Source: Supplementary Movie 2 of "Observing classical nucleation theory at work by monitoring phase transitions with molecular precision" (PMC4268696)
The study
The authors use atomic force microscopy (AFM) in liquid to watch a purified protein, glucose isomerase from Streptomyces (a tetramer, hydrodynamic radius about 4.5 nm), assemble in two dimensions on a mineral surface, mica. There are no cells and no fluorescent markers.

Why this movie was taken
To follow one surface area over time at molecular resolution. Single panel, tapping mode; the colour presumably shows height (brighter = higher), though no colour scale is given. Frames 1-11: mica under a pre-wetting protein solution (0.01 mg/ml, 10 mM Hepes pH 7.0, 50 mM MgCl2; a related figure legend says this solution was high in NaCl, so its NaCl content is unsure). The liquid cell was then flushed with the same protein, buffer and MgCl2 plus 10 mM NaCl, intended to trigger crystallization; this applies from frame 12. Frames are 170 s apart, 40 frames, no printed clock. Each image is scanned line by line upwards, so molecules moving during the scan may not be resolved individually. Field 750 x 750 nm; no scale bar.

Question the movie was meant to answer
How does the protein layer on the mica change over time after the solution is exchanged, and how are the molecules arranged in any clusters of different sizes?

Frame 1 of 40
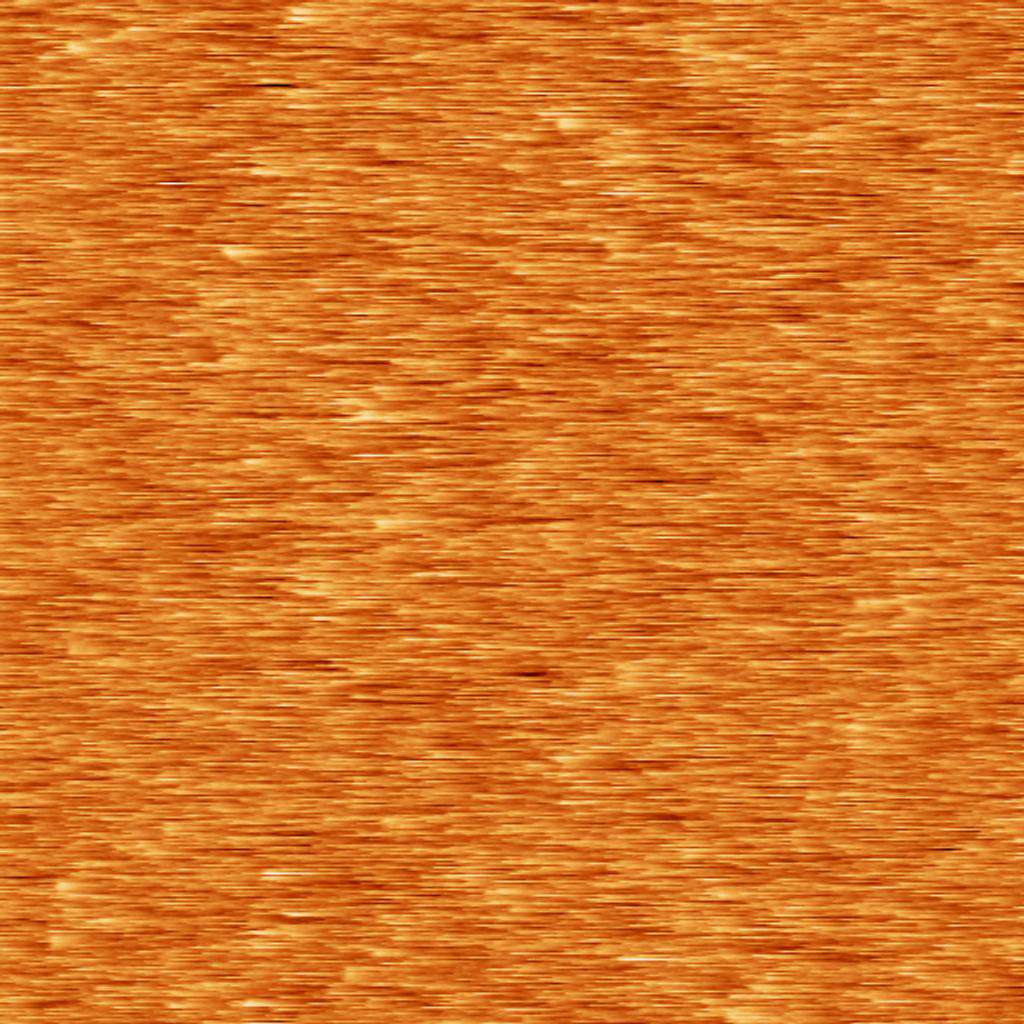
Glucose isomerase is a compact enzyme of four subunits that normally works dissolved in the cytoplasm, converting xylose to xylulose and glucose to fructose. Here the intact tetramer, about 9 nm across, is a building block. At pH 7 both the protein and mica should carry net negative charge, so the 50 mM Mg2+ probably bridges them, while Na+ may compete for the mica and screen the attraction. A tetramer held loosely can slide, turn and detach, so it can sample contacts with its neighbours; a two-dimensional crystal requires enough crowding and binding without freezing that motion. The coming switch to 10 mM NaCl tests whether changing this balance drives assembly, and whether small clusters already have crystal order or acquire it later.

For now the system shows no assembled state: neither fixed single molecules nor a lattice is resolved anywhere. Height instead fluctuates from one scan line to the next, giving short streaks, as expected if weakly adsorbed tetramers move faster than the tip can trace them. A few higher patches, some a few molecules wide, persist over several lines and may be briefly held molecules or transient groups. Sparse coverage with scan noise could look similar, so one frame cannot establish how much protein is adsorbed.

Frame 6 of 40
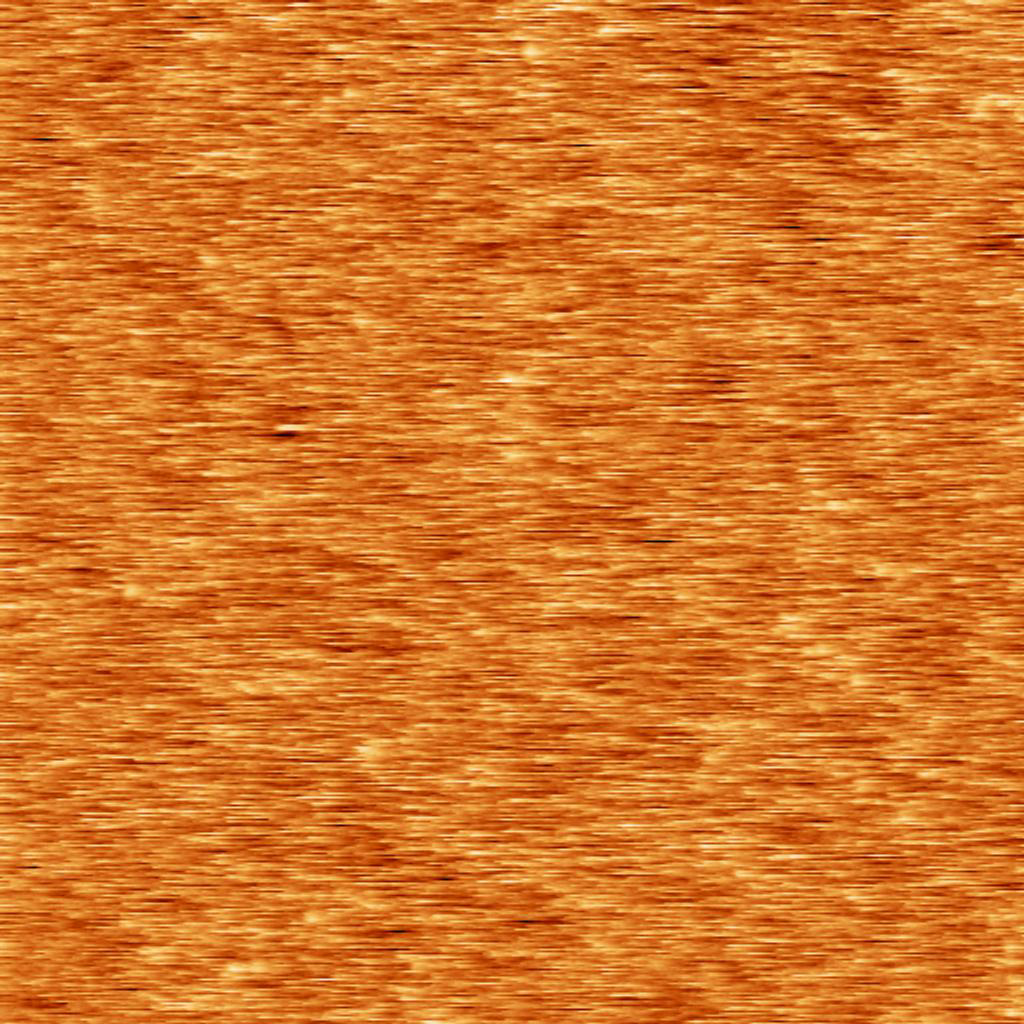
The protein layer stays without visible order for these 14 minutes: no lattice appears and no cluster grows, so any adsorption and release seem to be roughly in balance. Raised patches about 30-45 nm across, room for a few tetramers side by side, turn up in different places from scan to scan. Most are absent from the next scan 170 s later. One patch does recur at nearly the same site in frames 4 and 5, but it has no clear counterpart in frame 6.

If these patches are protein, they are probably short-lived groups whose few contacts, with each other and through Mg2+ to the mica, are too weak to outlast thermal motion. A tetramer briefly caught on a stickier mica site could look similar, and none shows internal packing, so whether small groups are ordered remains open. The lasting lack of growth suggests that this solution does not favour stable assembly, giving a baseline for the coming exchange.

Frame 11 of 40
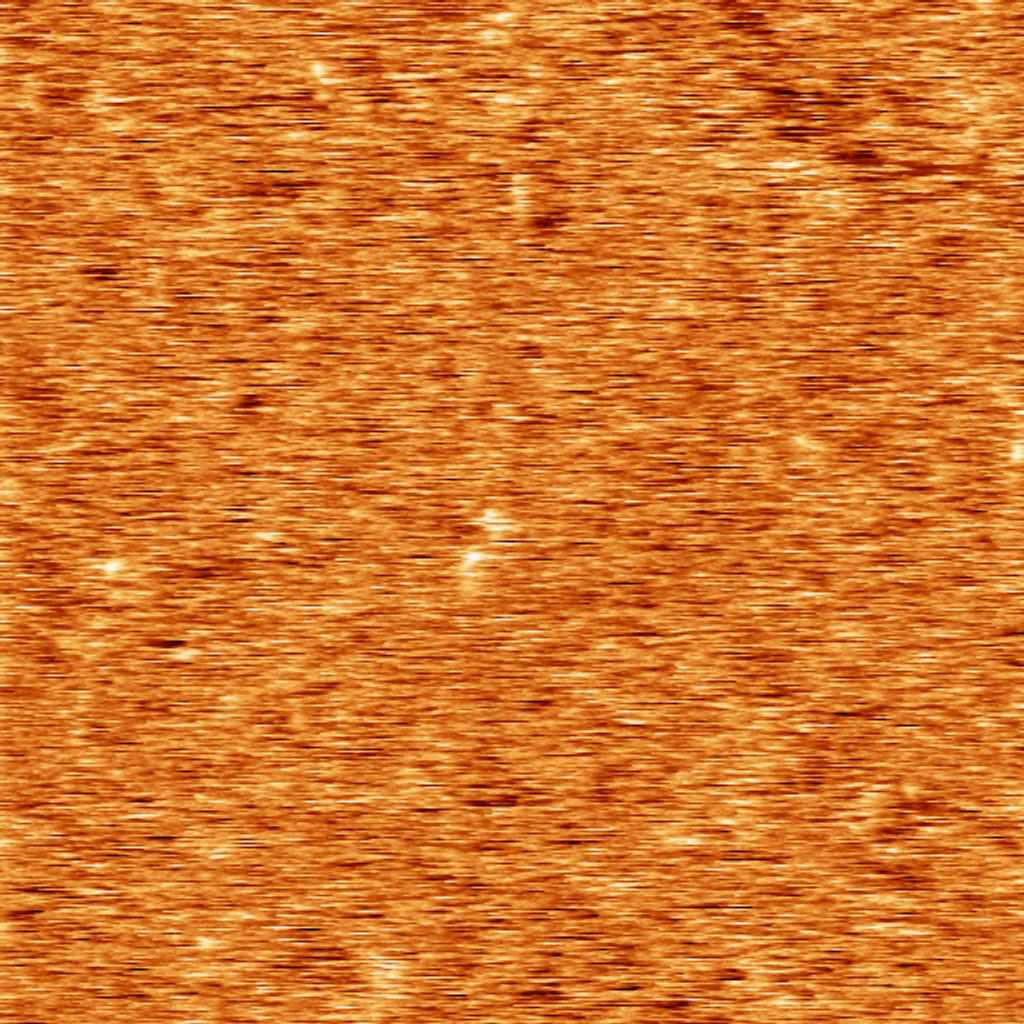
The layer still has no resolved lattice or growing cluster, but it is less uniformly fleeting than I suggested: a few sites hold raised material across several scans. One small patch on the left recurs, within about 20 nm, in every scan from frame 6 to 11 (about 14 minutes), and another near the upper edge does so in frames 9-11. Neither spreads. Tetramers probably stick there at a mica defect or a stronger Mg2+-bridged site, though repeated capture of new molecules would look the same. The two adjoining patches near the centre are distinct only in frame 11, so they may be another brief encounter.

A low band at the upper right also keeps returning, sharpest in frames 10 and 11. It might be a gap in an otherwise mobile protein film, or simply relief in the mica. Local sticking without spread suggests that neighbouring tetramers do not yet bind firmly enough for growth. This is the last scan before the exchange.

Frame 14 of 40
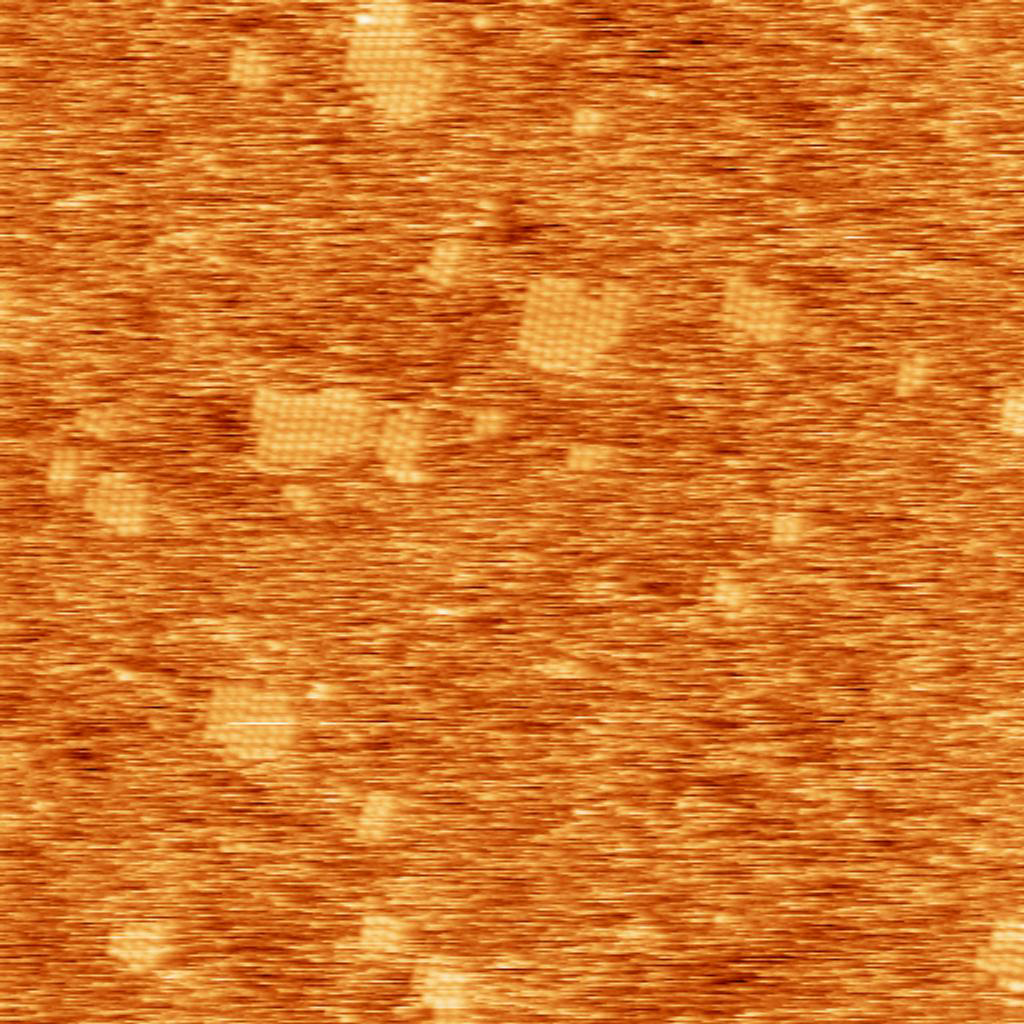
The exchange tips the layer into assembly: tetramers now lock into many separate two-dimensional crystals, first seen in frame 12. If the earlier solution was high in NaCl, lowering Na⁺ probably strengthened Mg²⁺-bridged adsorption, crowding the mica enough to nucleate crystals while molecules stayed mobile. Streaks between islands fit such a mobile pool.

Tetramers pack in regular rows about 8-9 nm apart, so the lattice is built from whole enzymes. Even islands only two or three molecules wide show this packing, favouring order from the smallest resolvable size, though a short-lived disordered precursor could escape this slow scan. The larger islands in frame 14 run their rows in the same direction to within a few degrees, although they stand far apart. The mica lattice probably sets that direction, as it does for amyloid-β fibrils [PMC11476711].

Island edges appear to gain and lose molecules: the central crystal grows by about half and becomes notched, while one left-hand island in frame 12 is gone by frame 13. Crystals of roughly 50 tetramers appear within one scan interval, one at the lower left in frame 13 and another at the left-centre in frame 14; rapid growth or arrival from nearby could explain them.

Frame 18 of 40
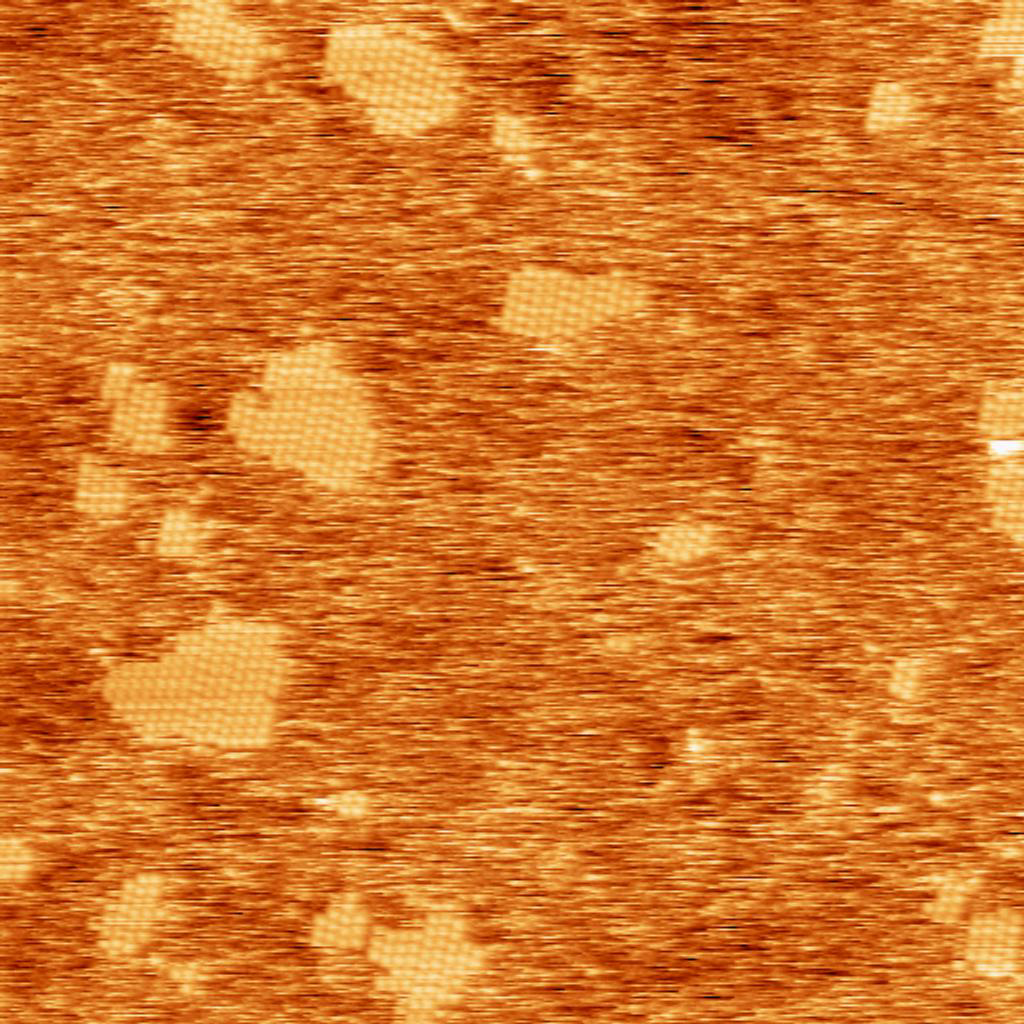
The crystals enter a phase of unequal growth over these 11 minutes, with some enlarging while others dissolve. The lower-left crystal barely changes until frame 16, then expands to roughly three times its area, about 115-120 tetramers, by frame 18. That is a net gain of about one tetramer every four to five seconds. Its left-centre neighbour loses a corner, becomes crescent-shaped in frame 16, then refills and outgrows its earlier size. So the contacts are reversible: tetramers at edges and corners, with fewer neighbours, probably leave and rejoin most easily.

Meanwhile the central crystal loses rows along its lower side, and the island to its right shrinks and is gone by frame 17. Larger crystals may be gaining molecules released by smaller ones through the mobile pool, but new islands still appear, so fresh adsorption probably contributes too. Regular packing fills both the enlarged crystals and islands only a few molecules wide, supporting growth by adding tetramers directly in lattice positions; the slow scan still cannot exclude brief disordered steps.

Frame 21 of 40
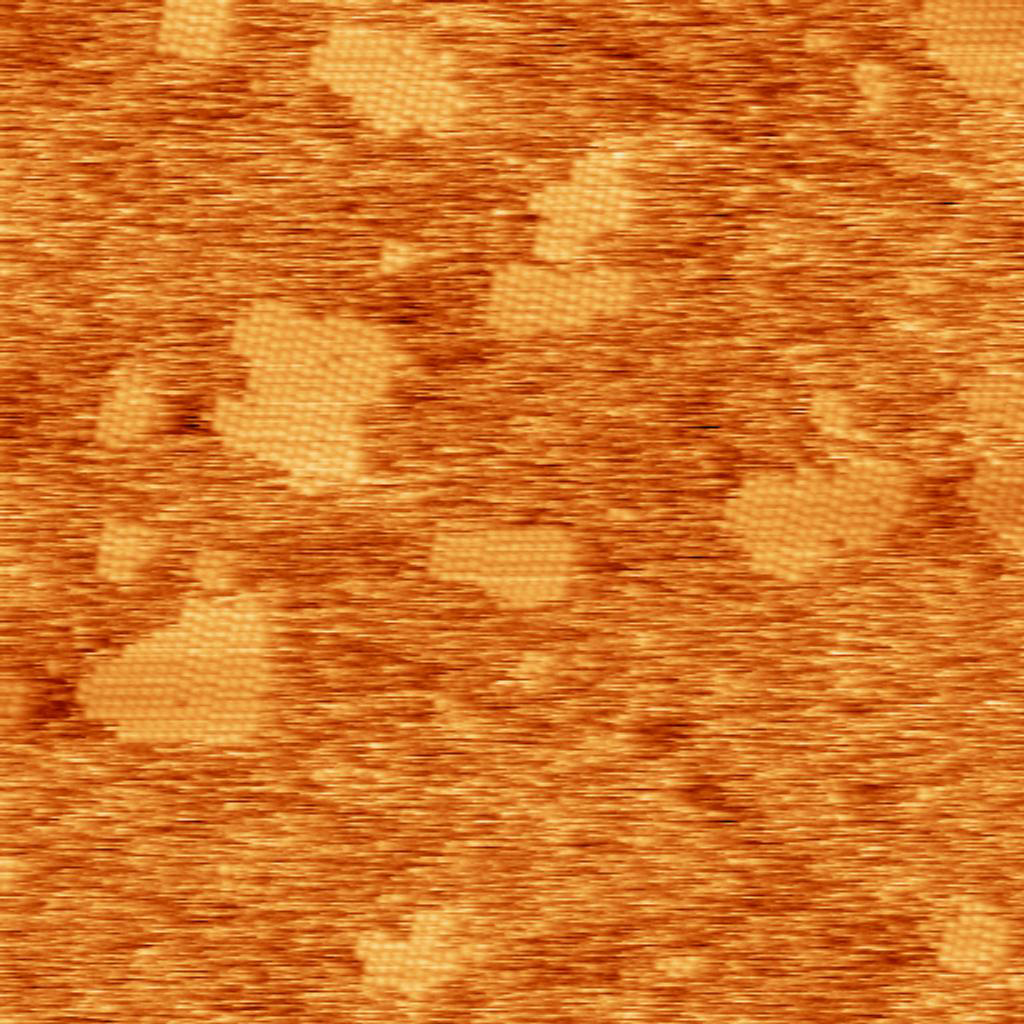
Most of the growth now goes into larger crystals, while nucleation continues and small islands come and go. Small islands near the lower edge vanish, whereas an island below the central crystal, first seen in frame 20, grows by about half by frame 21. In that same last interval, two others appear where no lattice was resolved: one of roughly 45 tetramers just above the central crystal, and one of roughly 100 tetramers to the right. At the right-hand site, that means a net gain of about one tetramer every two seconds, if it grew in place; a preformed raft could also have drifted in.

Small losses hardly cover these gains, so the mobile pool or solution probably supplies molecules too. Growth remains reversible: the central crystal gains lower rows in frame 20, then loses them. The left-centre crystal expands mainly after frame 20. Regular rows fill even the newest crystals, with a few single-molecule-sized dark spots that may be vacancies. Growth therefore seems to preserve order, although stages shorter than 170 s remain unseen.

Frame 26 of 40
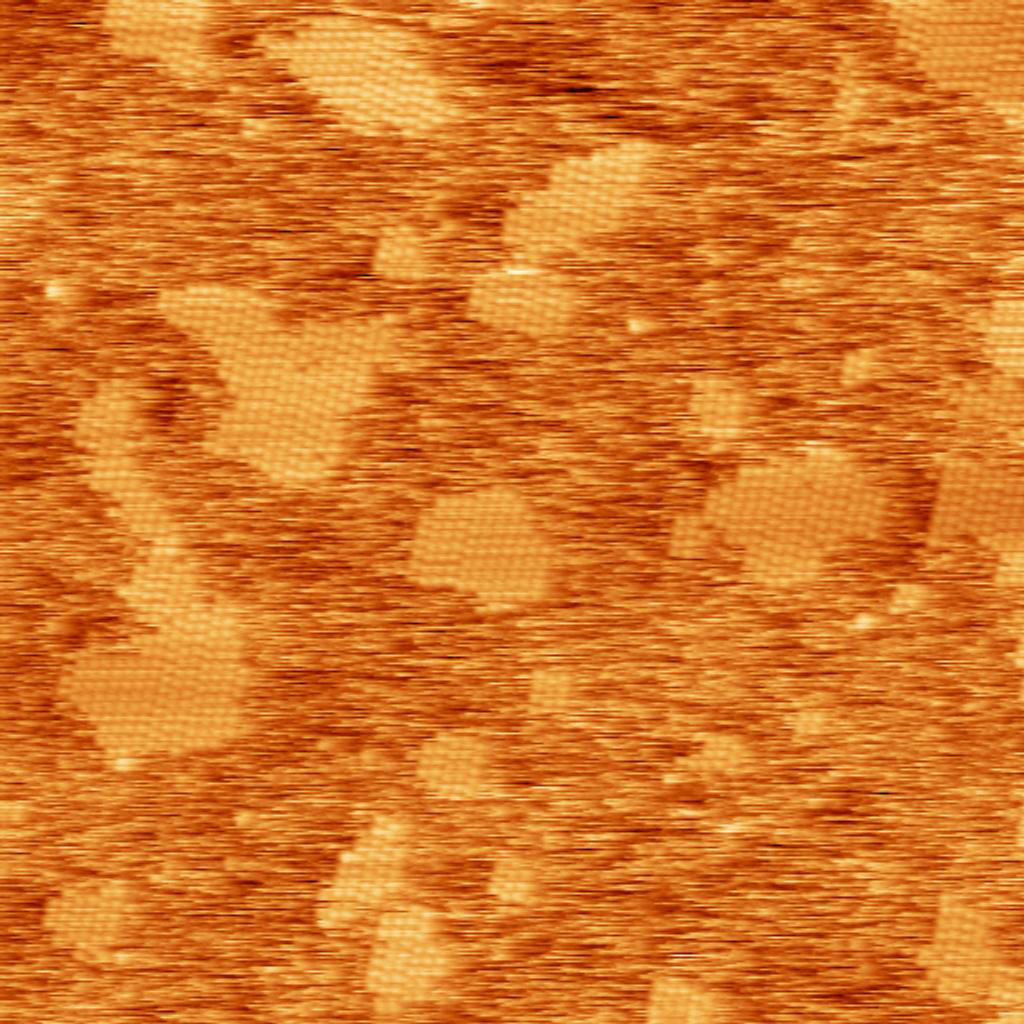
The lattice keeps spreading over these 14 minutes, and in the last two scans nucleation outpaces the loss of islands: by frame 26 many small islands dot the mica. The protein supply is therefore probably not exhausted. A lattice of roughly 25 tetramers appears in frame 22 above the lower-edge crystal and soon expands, while another small lattice, seen in frame 23, is gone by frame 24. A patch below the central crystal is blurred in frame 24, already shows rows in frame 25 and is clear in frame 26; slower motion as it grows would explain this, so it is weak evidence for a disordered stage.

Growth also links crystals. The far-left islands extend until a strip joins them to the lower-left crystal in frame 25, and it persists. By contrast, the original central crystal and the one just above it (from here the central-upper pair) touch yet keep a visible seam. Their rows run in the same direction but are shifted sideways by roughly a quarter to a third of a row spacing, so the seam is a mismatch of position rather than of orientation. A second pair near the lower edge also keeps a seam. The island below the pair is now the larger, central crystal. The left-centre crystal sends out an upper arm while losing material elsewhere, so edge exchange continues.

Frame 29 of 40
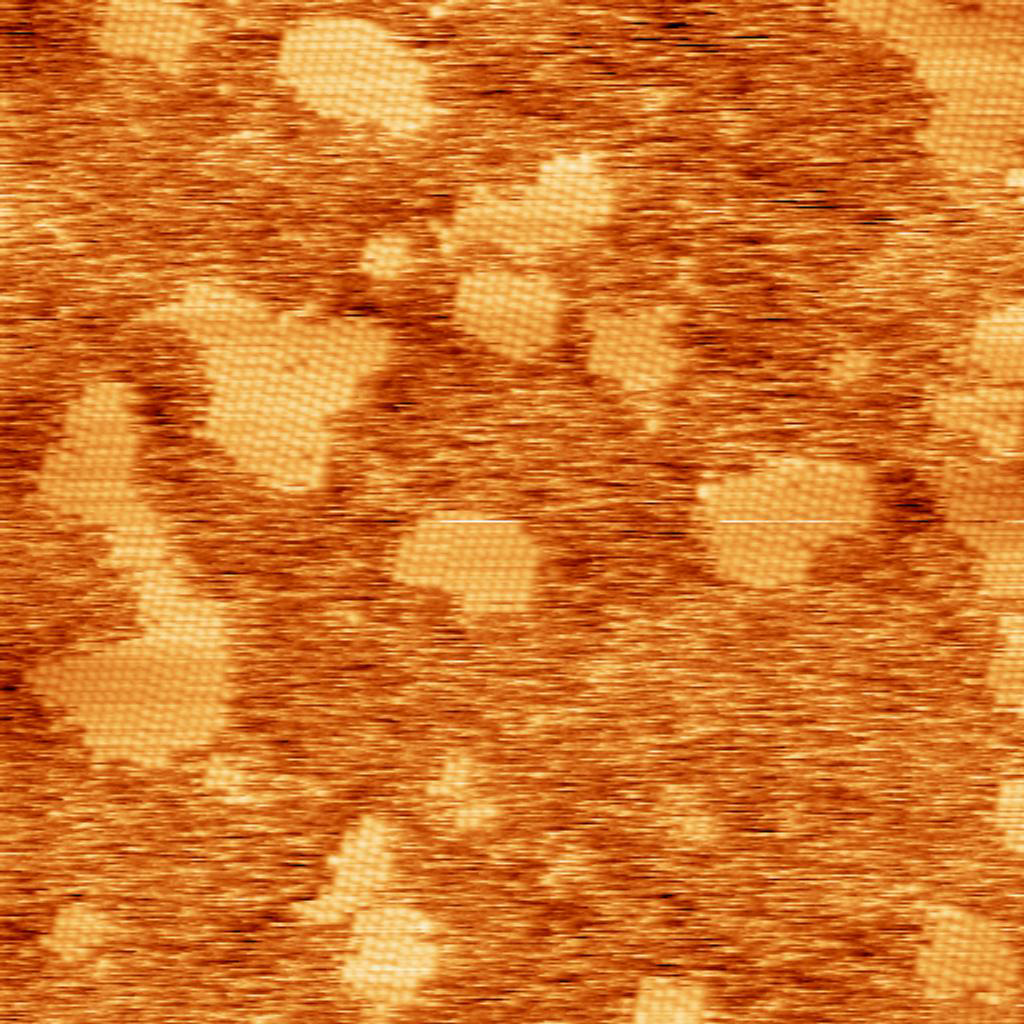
The burst of small islands proves mostly transient: several seen in frame 26 are gone by frame 27, and the one above the right-centre crystal shrinks, then disappears by frame 28. Nucleation outpacing loss was therefore only a brief phase. Small crystals probably dissolve more readily because most of their tetramers sit at edges with few neighbours. Larger ones mostly survive but keep exchanging molecules: the upper-right crystal spreads downward, and the far-left arm broadens while its bridge to the lower-left crystal persists. Meanwhile, the central and right-centre crystals lose lower corners.

The pair above the central crystal stays distinct. A narrow neck seems to link them in frames 27-28, but a gap separates them in frame 29, so contact need not lead to fusion.

Nucleation has not stopped: about 40 tetramers form a lattice beside this pair in frame 29, where none was resolved in frame 28. It is already ordered, though growth in place and arrival of a preformed raft remain indistinguishable at this interval.

